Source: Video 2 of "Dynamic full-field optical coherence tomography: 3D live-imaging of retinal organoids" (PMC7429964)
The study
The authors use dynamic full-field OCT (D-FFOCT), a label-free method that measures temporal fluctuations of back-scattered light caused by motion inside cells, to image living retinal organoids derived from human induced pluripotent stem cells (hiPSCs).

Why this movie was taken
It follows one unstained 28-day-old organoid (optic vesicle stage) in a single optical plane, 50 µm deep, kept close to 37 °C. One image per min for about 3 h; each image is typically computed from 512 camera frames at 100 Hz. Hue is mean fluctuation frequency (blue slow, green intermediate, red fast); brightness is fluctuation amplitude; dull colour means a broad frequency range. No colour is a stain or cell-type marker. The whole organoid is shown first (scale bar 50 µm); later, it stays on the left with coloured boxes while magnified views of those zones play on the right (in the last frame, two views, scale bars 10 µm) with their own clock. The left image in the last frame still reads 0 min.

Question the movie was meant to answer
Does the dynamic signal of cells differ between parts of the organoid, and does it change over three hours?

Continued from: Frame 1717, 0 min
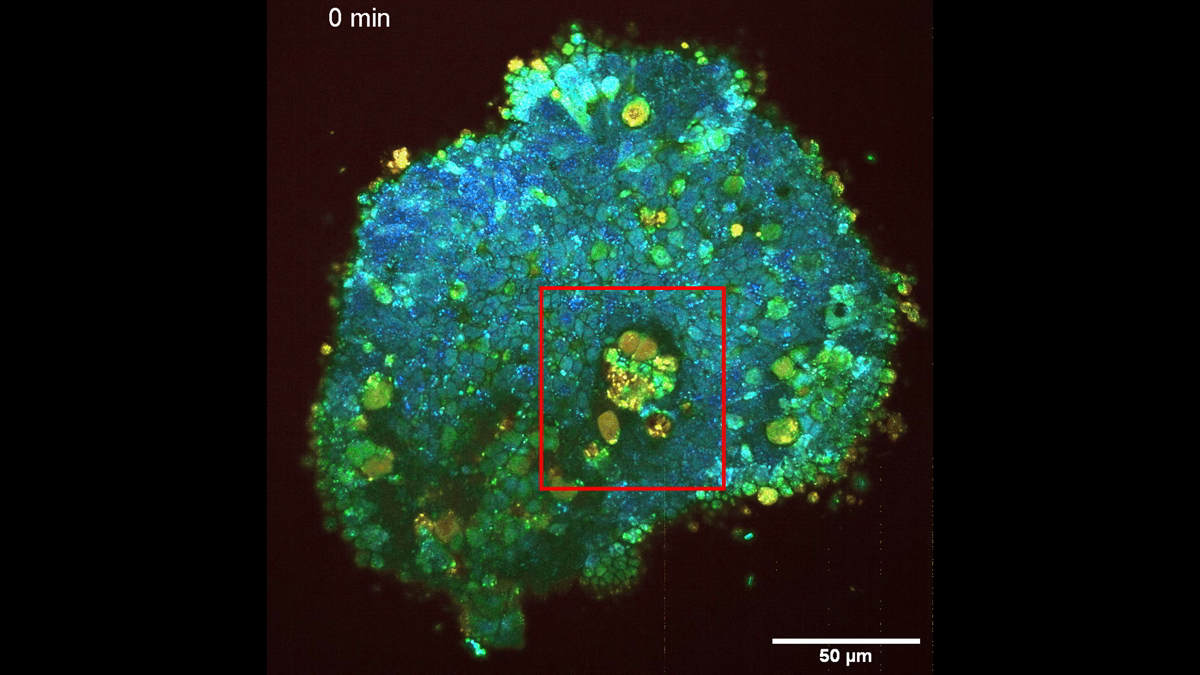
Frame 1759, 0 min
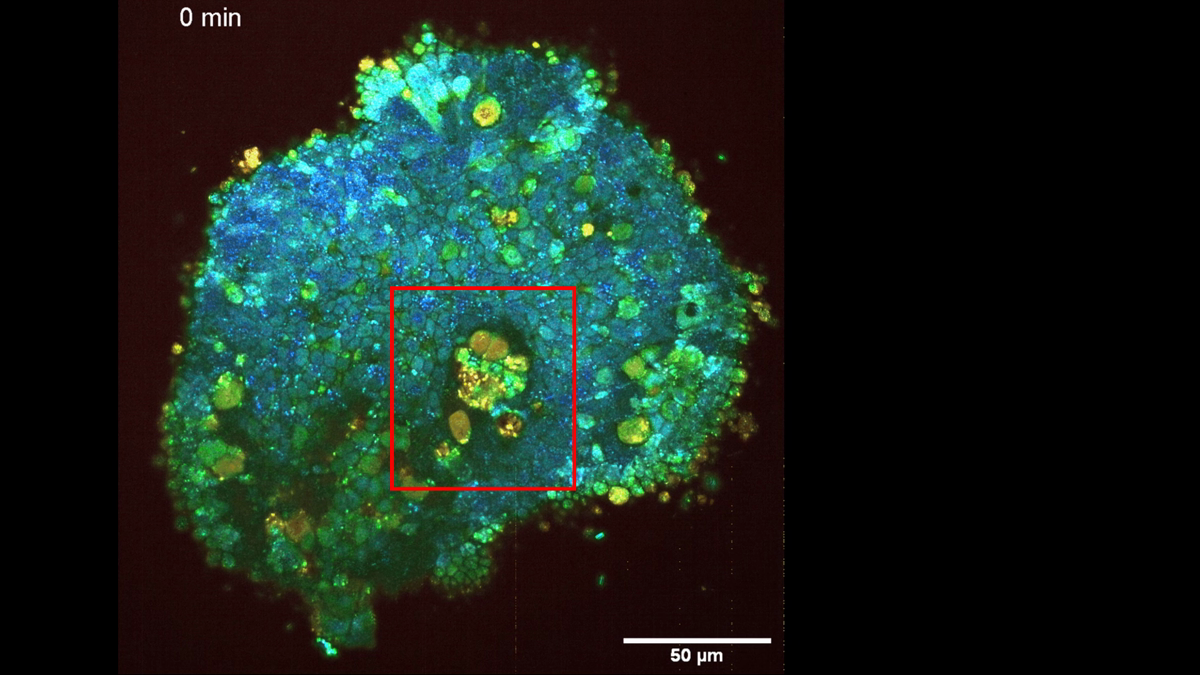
The organoid has not changed: the clock still reads 0 min, and its cells keep the same signal and the same positions relative to one another. The whole section slides sideways as one rigid picture to make room for the coming enlargement, so this is neither tissue movement nor cell migration.

The starting state does show that the unusual activity extends beyond the main cluster. Just below it lie a smooth, fast oval body, about 7 by 11 µm, and a coarsely granular one about 8 µm across, each set apart in dim surroundings. They could be cells shed into the same space or dying cells still embedded in the tissue, and one plane cannot tell which. They give useful reference points for what follows: local breakdown or clearance should change bodies one by one, whereas a shift in depth should alter the cluster, these neighbours and the surrounding packed cells together.

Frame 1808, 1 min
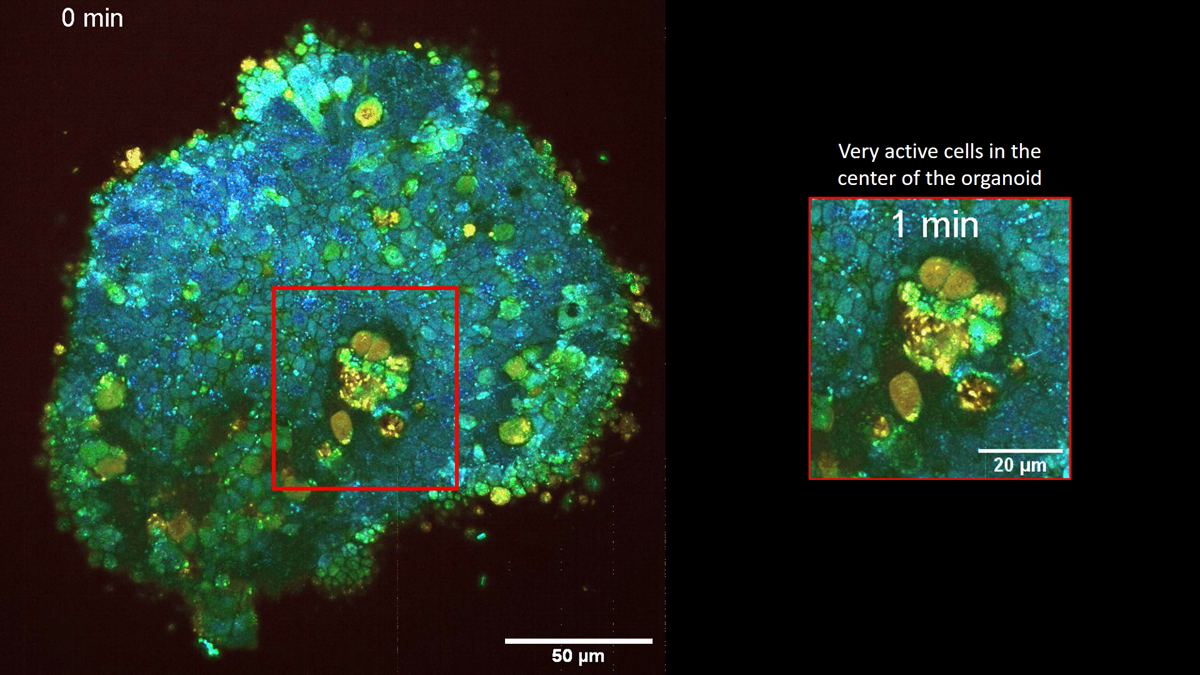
The central pocket has barely changed after one minute: the smooth pair, the granular mass and the separate bodies below keep their arrangement. Collapse or clearance of whole cells is therefore not that fast here, even though their contents fluctuate within fractions of a second.

The authors call these cells "very active", but the signal reports motion, not vigour. Motor-driven transport could produce it, and so could passive jostling of debris in a cell whose cytoskeleton has failed. The granular cells contain distinct, fast, bright bodies roughly 1–2 µm across, most clearly in the isolated cell at the lower right, where dim cytoplasm separates them. They could be swollen lysosomes, engulfed material or fragments of a dying cell. The smooth pair and the oval cell instead fluctuate fast but more evenly, though the oval has bright grains at its lower end. That may be an early step from smooth to granular, which the coming minutes can test.

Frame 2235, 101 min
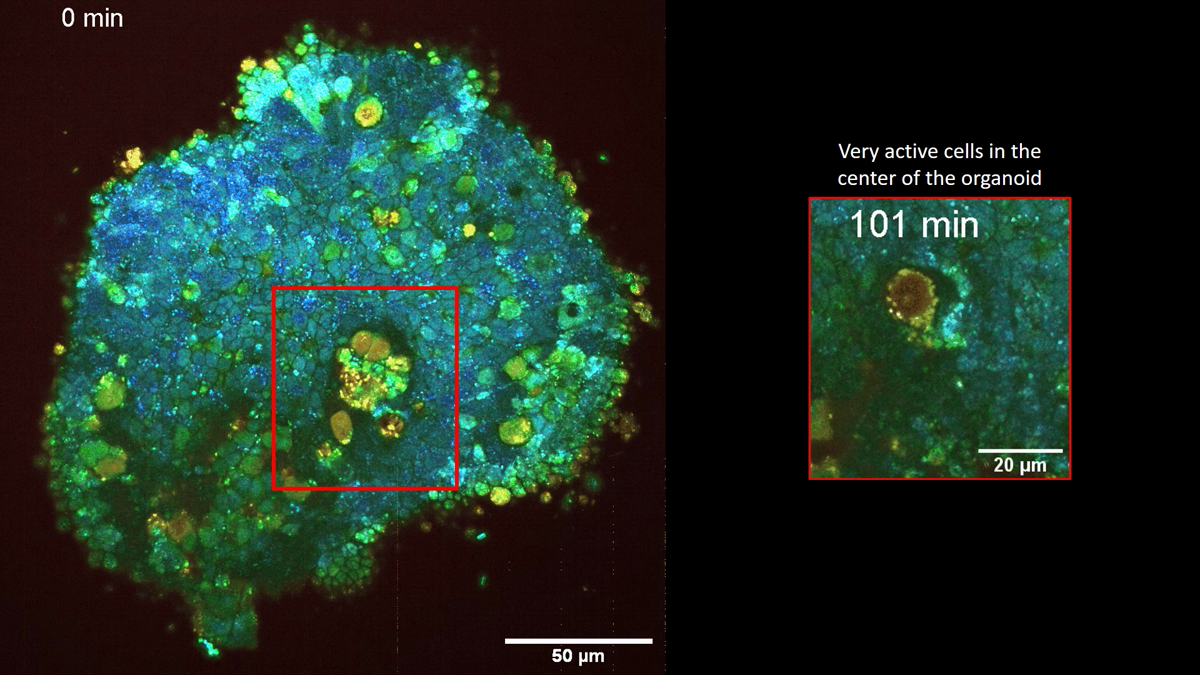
The central pocket loses its active cells through both individual and shared changes. The smooth oval cell supports the smooth-to-granular sequence: it is still even at 18 min, contracts and fills with bright grains by 35–39 min, is a compact granular body at 52 min and is gone by about 60 min. One of the smooth pair turns into a bright granular clump by 39 min, while its partner keeps an even core until it is lost by about 49 min. The granular neighbour of the oval instead looks larger at 18 min, with a dim centre, and fades from about 66 to 83 min. Such separate schedules fit cells dying one by one, probably by condensation and fragmentation.

Large ringed bodies add a late version. From about 13 min they show within the granular mass, and two lie stacked by 50 min. The lower one loses its even core to a basket of bright grains by 66–77 min and dwindles, while the upper, about 12 µm across, still has a fast, even core ringed by bright grains at 101 min. This could be organelles pushed around a vacuole or nucleus, or a phagocyte around an engulfed corpse.

Beside it, fragments dwindle to a slower-fluctuating arc along the pocket wall. Clearance is plausible, but no engulfment is seen, and surrounding tissue dims and changes texture after 52 min, so tilting of the tissue through the plane may contribute.

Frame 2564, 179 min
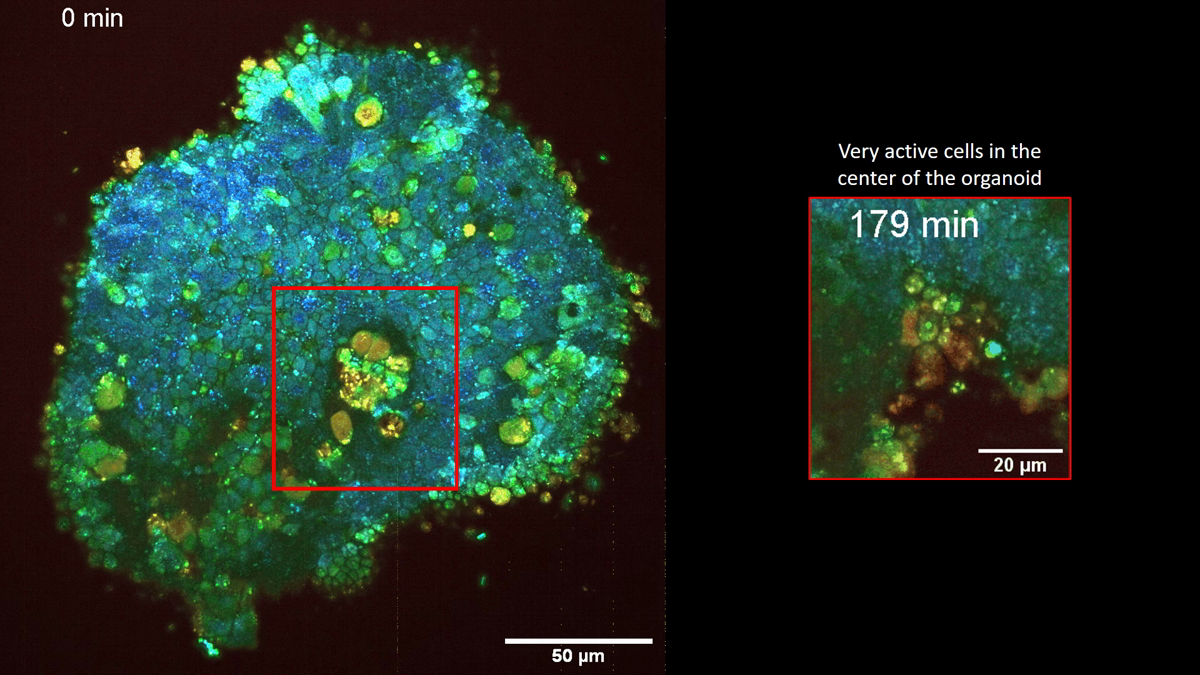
The pocket empties and the tissue beside it opens a cleft, along which fast, granular cells gather. The large ringed body holds its place to 110 min, then within about 3 min slides some 6 µm toward the lower rim, loses its ring of grains, narrows from about 12 to 5 µm and vanishes, leaving a slow-fluctuating patch where the arc was. Packed cells around it hardly change in those minutes, so a jump of the whole plane is unlikely; the body may have been squeezed out of the pocket, or dropped below the plane within it.

Granular cells already line the dented outer margin below. A dark gap opens just inside them from about 125 min and has joined the outside by about 138 min, when its tip reaches the patch. By 166–179 min rounded bodies, roughly 3–8 µm across, pile up there and extend into the former pocket site. A small fast body above the cleft stays in place from 115 to 166 min, which again favours a real local opening, and no sampled plane of the authors' depth stack of this organoid, down to about 75 µm, shows such a cleft. Dying cells losing adhesion and shedding would fit, as would folding or retraction exposing cells already there. The late pile may be new arrivals, not the original cells. Adjacent packed cells, probably progenitors, stay slow, so the strong activity remains local.

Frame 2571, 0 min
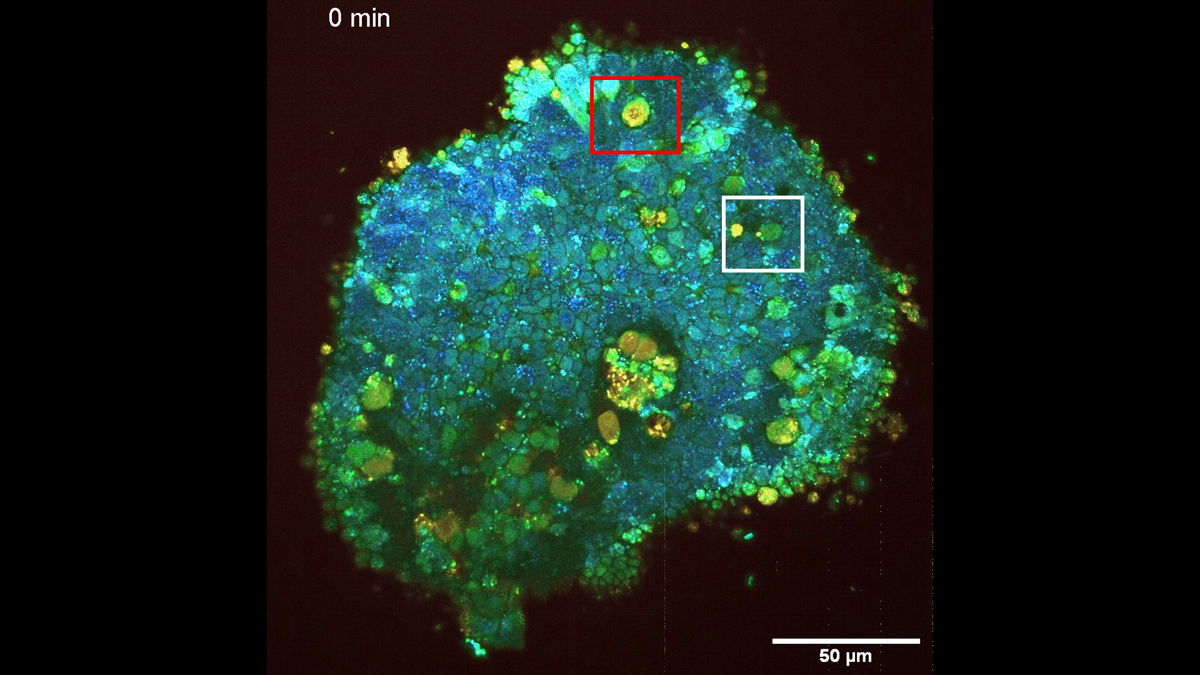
The organoid has not recovered or closed its cleft: the clock is back at 0 min and this is the starting section, so no change has occurred. Attention now shifts to single cells that fluctuate fast while embedded in slow, closely packed tissue, probably progenitors.

The first is the fast round cell below the top edge, about 10 µm across, whose granular, faster centre sits inside a slightly slower rim. Rounding for mitosis, early death or a phagocyte holding engulfed material could each produce this. The second site holds a compact, bright, fast body about 4 µm across in a dim gap, near a smooth, intermediate-speed oval cell of about 6 by 8 µm with a tiny bright body at its side. The compact body is small enough to be a condensed apoptotic cell or fragment, and the oval cell may be a neighbour that could engulf it, or also be dying. Division should yield two daughters, whereas death should bring shrinkage or fragmentation.

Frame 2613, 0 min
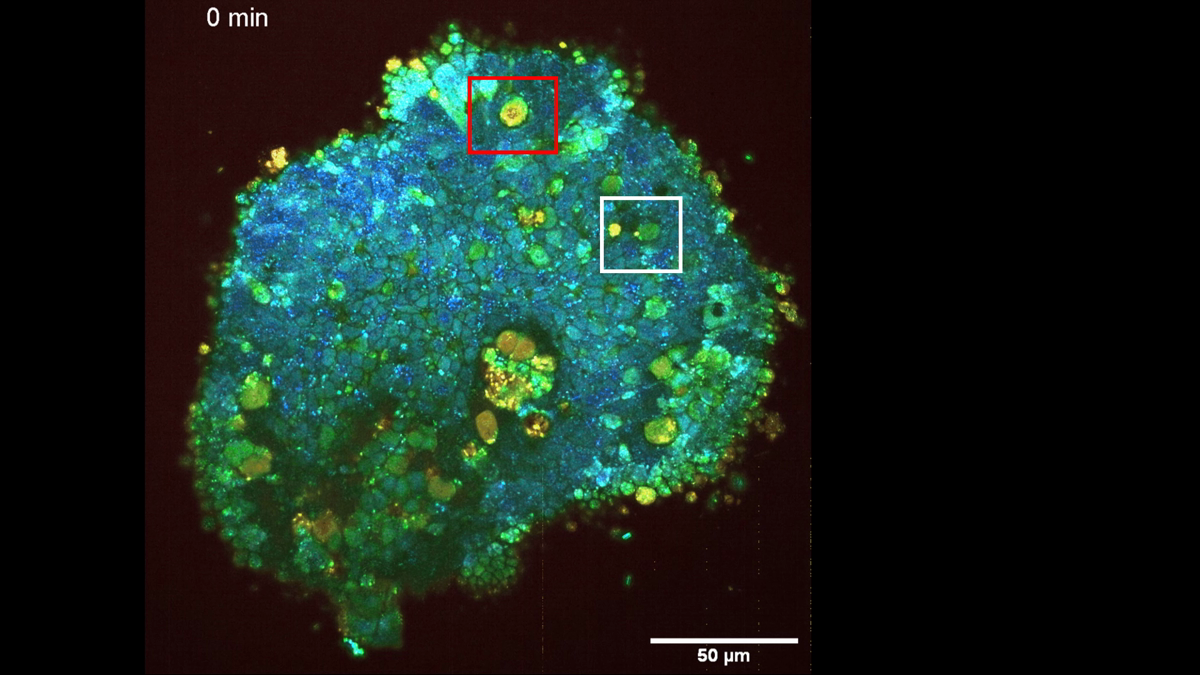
The organoid has not changed: the clock stays at 0 min and all its cells keep their signal and relative positions while the whole section slides aside as one rigid picture. Nothing has migrated, divided or died here.

The starting state does show that the two chosen sites lie about 60 µm apart, the first about 20 µm and the second about 27–36 µm inside the nearest edge of this section, with slow, closely packed cells, probably progenitors, between them and around them. These fast cells are therefore not being shed from the outer edge in this plane, and whatever drives their motion looks confined to single cells or small groups. Scattered death is known in developing neuroepithelium, where neighbours often clear the corpses, and scattered mitoses would also be expected among progenitors. The distance helps interpretation: if the two sites change on separate schedules while nearby packed cells stay recognisable, events within individual cells become likelier than a shift in depth.

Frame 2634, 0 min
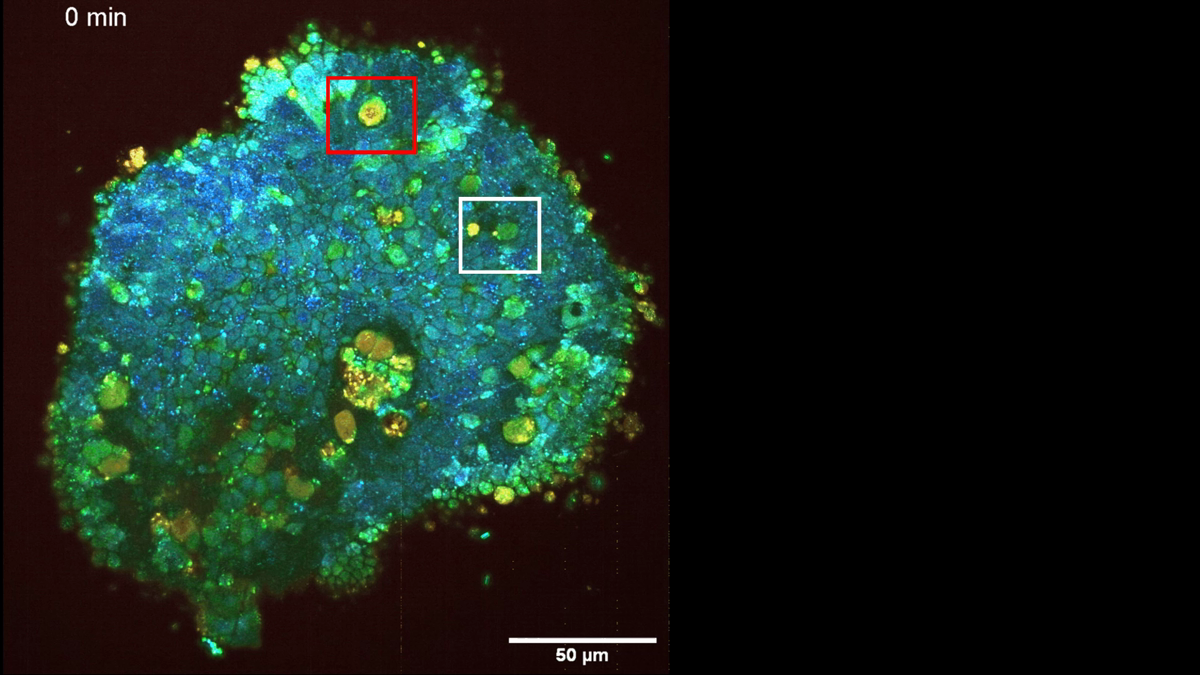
The organoid has not changed: the clock still reads 0 min and the section finishes sliding aside as one rigid picture, with every cell keeping its signal and its neighbours. This gives no evidence of division, death or clearance.

The starting state does add a caution for the first site. The fast round cell lies only about 10 µm from the inner end of the strongly active fan, and the fan leaves this plane by 33 min. If the cell changes over the same period, regional remodelling or a depth shift could explain it as well as a process inside the cell. The second site is probably the cleaner test, because slow, closely packed cells, probably progenitors, surround its compact body and oval cell, and because it lies deeper inside the section, where surface shedding is less likely within this plane.

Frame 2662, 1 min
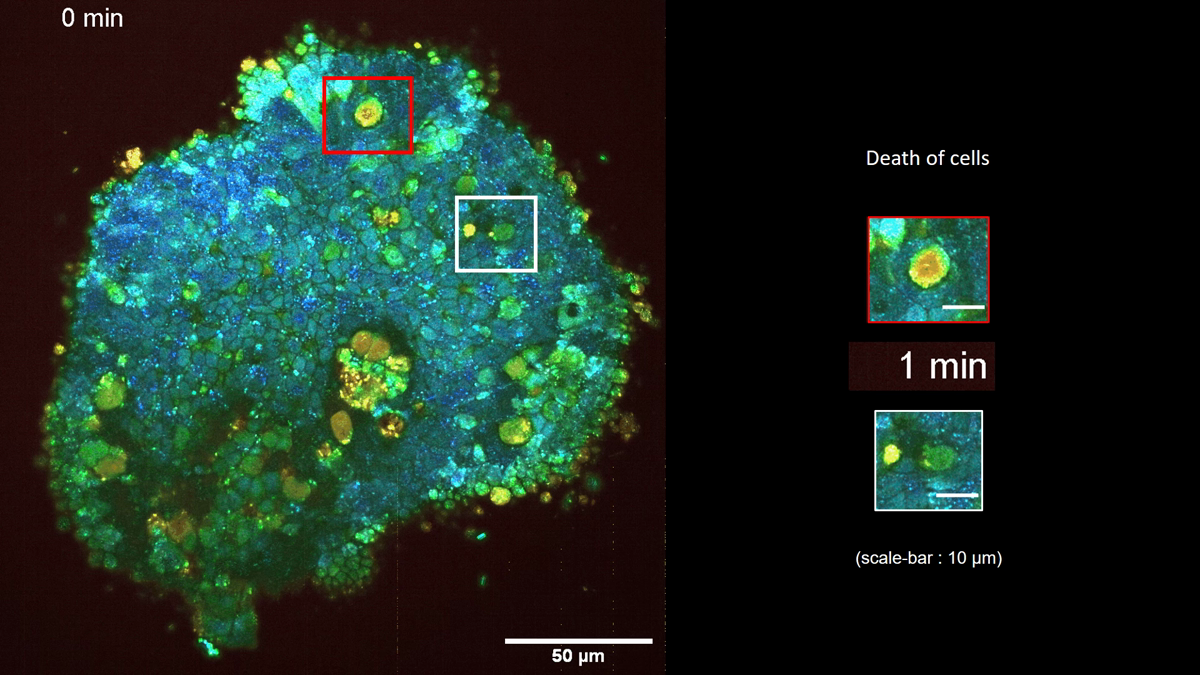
The two fast-fluctuating sites keep their cells over the first minute, while the motion inside those cells varies slightly. In the round cell near the fan, the granular centre looks a little smoother, while the slightly slower rim and the width of about 10 µm hold. Freely moving contents behind an intact periphery would suit a dying cell, but organelles reshuffle within a minute in living cells too, so a single step is probably ordinary fluctuation.

At the second site, the compact body stays about 4 µm across. The tiny bright body beside the oval cell dims, leaving weak grains along that cell's edge; after one interval this could be a flicker of its motion or a slight move out of focus, and it is no evidence of uptake.

The authors label both sites "death of cells", yet no cell has shrunk, fragmented or divided so far. Neighbouring packed cells, probably progenitors, stay slow and recognisable, so a large depth shift is unlikely over this minute.

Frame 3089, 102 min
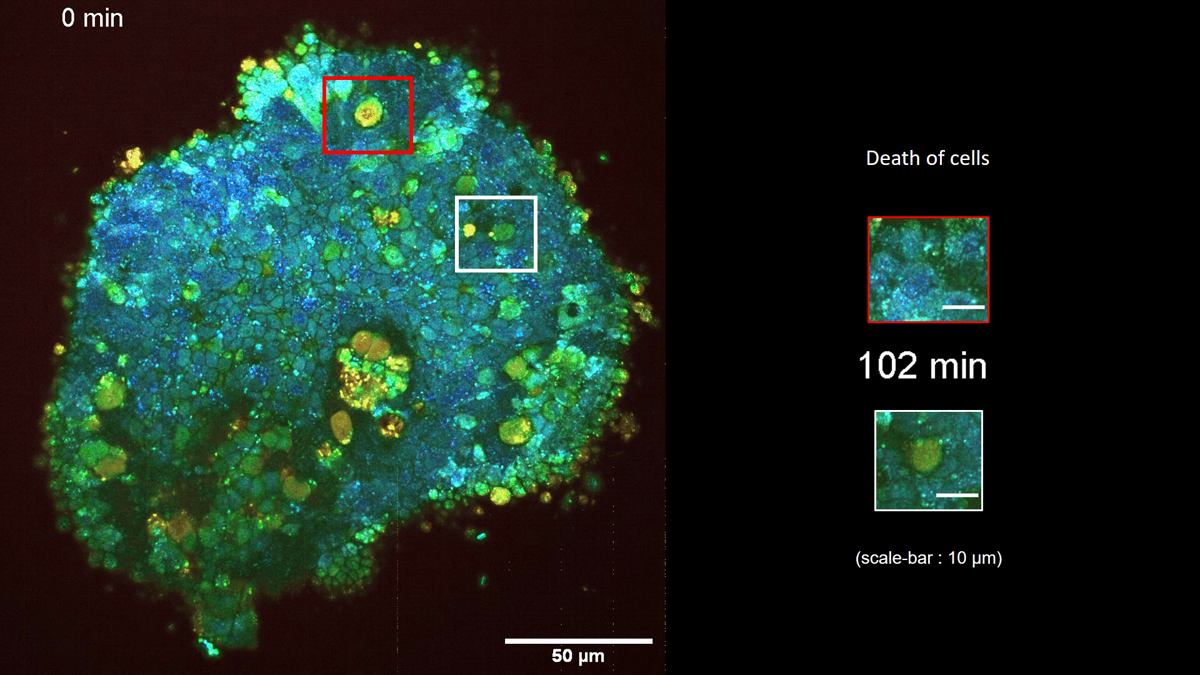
Near the fan, the fast round cell breaks down and disappears, which supports death over mitosis: it turns granular by about 10–17 min, becomes lobed and ragged by 34 min, shrinks to about 5 µm by 68 min and is gone by 83–85 min without leaving two daughters. In similar organoids imaged this way, a progenitor passed from prometaphase to telophase within 16 min, and speckled cells with saturated signal were read as dying (PMC10539404). The tissue around the cell keeps matching one level of the authors' depth stack until about 44 min, so the early fragmentation is a change in the cell; afterwards that tissue shifts by roughly 5 µm, which may hasten the final loss. Slow, closely packed cells, probably progenitors, occupy its place by 102 min, but no engulfment is seen.

The second site stays at one level throughout and follows a different schedule, favouring events in individual cells. Its compact body shrinks and is lost by about 38 min without approaching the oval cell, so uptake by that cell looks unlikely. The oval cell instead rounds up, carries bright grains along its edge from about 47 to 85 min, and by 102 min fluctuates faster over a broader frequency range. It may be entering an early stage of death, with its contents less constrained, but stress without death remains possible.

